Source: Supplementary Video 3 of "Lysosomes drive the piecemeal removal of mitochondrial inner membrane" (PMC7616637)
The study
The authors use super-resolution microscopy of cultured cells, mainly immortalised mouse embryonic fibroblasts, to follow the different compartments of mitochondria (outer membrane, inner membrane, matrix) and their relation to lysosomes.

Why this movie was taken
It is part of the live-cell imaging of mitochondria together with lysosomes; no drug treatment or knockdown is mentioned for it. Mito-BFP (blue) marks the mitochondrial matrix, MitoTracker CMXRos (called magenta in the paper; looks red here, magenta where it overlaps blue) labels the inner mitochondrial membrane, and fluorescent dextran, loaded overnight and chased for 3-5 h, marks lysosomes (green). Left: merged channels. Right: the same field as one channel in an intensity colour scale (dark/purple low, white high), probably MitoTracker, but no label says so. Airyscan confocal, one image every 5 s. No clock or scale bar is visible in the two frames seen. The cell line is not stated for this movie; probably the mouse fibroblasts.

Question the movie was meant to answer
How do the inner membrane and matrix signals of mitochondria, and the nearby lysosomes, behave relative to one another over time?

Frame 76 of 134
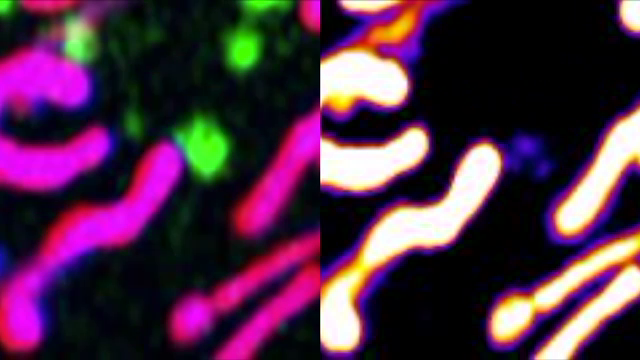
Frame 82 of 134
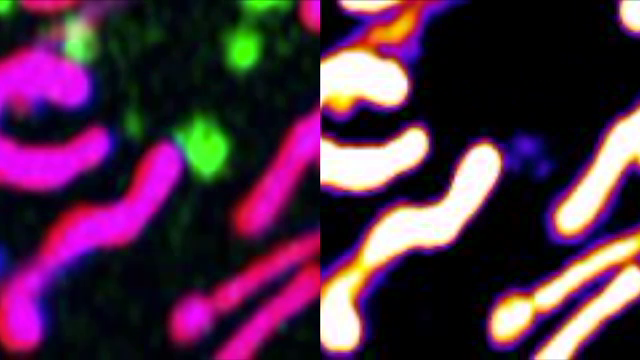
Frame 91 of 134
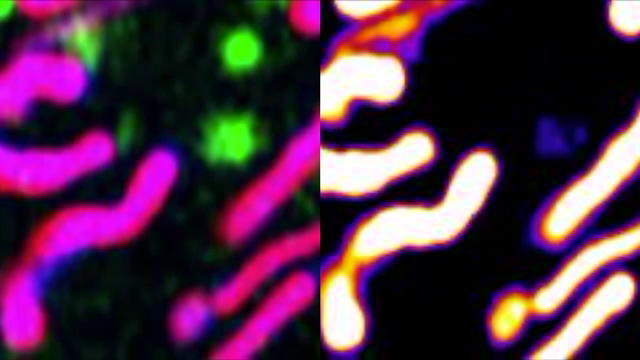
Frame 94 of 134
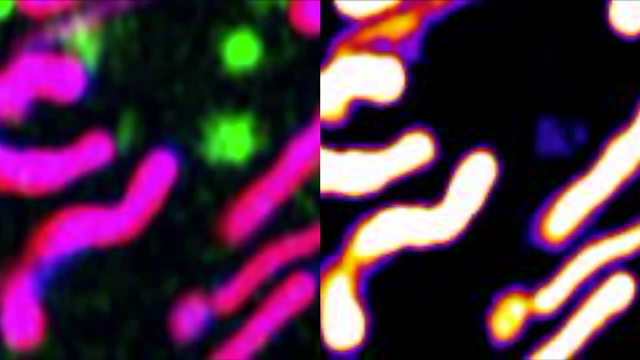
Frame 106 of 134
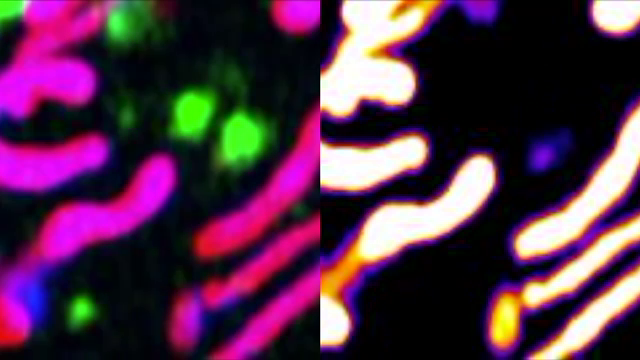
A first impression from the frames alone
MitoTracker cargo sits repeatedly at the lysosome's edge as discrete, rearranging foci. Seen: three foci at 76 with the outermost near the far rim, a patch plus rim focus at 91, and one brighter focus straddling the rim at 106 where dextran is weak, without obvious Mito-BFP. Inference: the material could be inner-membrane vesicles pressed against the limiting membrane, cargo held in an inward fold, or vesicles attached outside. The rise in focus brightness after weakening argues against steady digestion as the only process and could reflect clumping or rotation. Whether the cargo is inside or outside decides what the whole movie means.

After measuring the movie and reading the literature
Mitochondrial cargo is mostly inside, once at rim
In one lysosome, the faint mitochondrial-membrane dye it carries is real and changes shape between images 5 seconds apart, but its main part lies at the edge of the lysosome signal in only one of the three images examined, so the film cannot say whether it is held at the rim.

Whether the cargo is inside, in a fold or outside cannot be tested here: there is no membrane marker, one plane, and saturated dextran. What can be counted is position, and it supports the claim only in part. The dominant focus is at the lysosome's edge in 1 of 3 images (1 of 5 over 46-106), in one lysosome.

A lysosome touches a mitochondrial rod and moves away with faint MitoTracker signal. Frames 76-120 are three real images, each held for 15 frames. The signal is not plain bleed-through: the tracked lysosome reads 12-15 units while bright neighbours read about 0.

At 76 the brightest focus is 22 px inside a lysosome of radius about 27 px, with a weaker one at the rim. At 91 the main patch is 19 px inside, with a weak satellite just outside. At 106 one focus straddles the edge. Compared with uniformly spread signal, 46-91 are deeper at a generous edge and near-uniform or slightly shallower at a strict one; only 106 is clearly edge-biased at every threshold.

Could movement between colour exposures make the 106 position? Blue and red do separate against the motion of one round mitochondrion (8 of 8 comparisons from five images, up to 23 px), and the 106 offset exactly opposes the lysosome's next step. But that pair does not include dextran, 121 points the other way, and Video 4 shows no red-dextran delay in a test that detects an injected one of 0.15 interval (next-step version; weaker with mean velocity). I put timing at 0.3.

The shape change is within one channel. From 91 to 106 the peak nearly doubles while the integral rises 20%, suggesting clumping, rotation or refocusing, which one plane cannot separate. Mito-BFP at the 106 focus is slightly above the rest of the lysosome, so absence of matrix is not proven.

The paper shows these images in Fig. 3g and already plots a fluctuating plateau rather than steady loss in Fig. 3h. LAMP1, 3D and CLEM data put such vesicles in lumens, and Fig. 6 describes unsevered forms. The inward-fold idea is thus the authors' model. Two Video 4 foci near dextran edges, and a discarded automatic test there, lean towards an edge or outside position, but among crowded lysosomes.

The nearest paper opened is the source; PMC10472865 shows similar transfer. Searches found no measurement of cargo position within lysosomes, which is weak evidence. What is left as new is a one-lysosome description of low interest.

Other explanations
1. Channel-timing shift contributes materially to the 106 rim position (0.3, lowered from 0.5). For: channels do separate with motion: for one round mitochondrion the blue-red offset opposes motion in 8 of 8 comparisons from 5 images (cosine -0.27 to -1.0, overlapping steps), reaching 23 px at image 46; the 106 focus offset (22 px) opposes the next displacement (cosine -1.0, 0.26 of the interval). Against: that is a blue/red pair, not red/dextran; at 106 versus the previous step the fraction is -1.74, impossible for one delay; at 121 the offset is along the preceding motion (+1.0); 91 is along motion too. In Video 4 no delay is seen (n=106 detections, slope -0.02, 95% CI -0.15 to 0.13 for the next step), and the same test detects an injected delay of 0.15 (p=0.013) or 0.3 (p<0.001). With mean velocity it is weaker: CI -0.09 to 0.30, injected 0.3 gives p=0.053. Both movies may not share scan settings.
2. Cargo in a dextran-poor pocket or inward fold at the membrane (0.25 as the main state). For: 106, secondary foci, off-centre cargo at 121, Video 4 foci. Against: main signal not at the edge at 46-91; saturated dextran prevents an exclusion test.
3. Vesicle attached outside (0.1). For: satellite 3.6 px out at 91; 60% of signal outside the strictest edge at 106. Against: travels with the lysosome; most signal inside the >100 edge.
4. Defocused mitochondrion (0.1). For: one plane; slight Mito-BFP excess at 106; background objects reach 77. Against: signal accompanies the lysosome over successive images.
5. Dextran bleed-through (<0.03): neighbours read about 0.
Reasons for brightening: clumping, or rotation/refocus, are not separable; the +20% integral also allows some added or refocused signal.

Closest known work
Nearest: PMC7616637 (opened, the source): same event, same images in Fig. 3g, cargo reported as luminal or invaginating. Left as new: only a description of foci position and compaction in one lysosome. PMC10472865 (opened by passages): rapid transfer of mitochondrial material into acidic structures in H9c2 cells; different reporter, no rim position in passages read. PMC13085890 (opened by passages): VDIM/LAMP1 colocalisation in bladder cancer cells, fixed, no sub-lysosomal dynamics in passages read. PMC12934144 (opened by passages): microautophagy review, general framework.

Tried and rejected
- My first weight on a timing artefact (0.5) was too high: the Video 4 test with an injected-delay control went against it.
- Global blue-red registration: only a few px, so the 23 px split is local; a first attempt failed on an argument error.
- Automatic radial test in Video 4 (32 detections, median peak depth -0.38 R, 91% near or outside the edge) nominally supports a rim or outside position; I discarded it because its 3 px margin admits halos of neighbouring objects. It remains an adverse result, not a refutation.
- Integrals at 46-76 depend on the rod mask; 121 is clipped at the border and its identity uncertain.

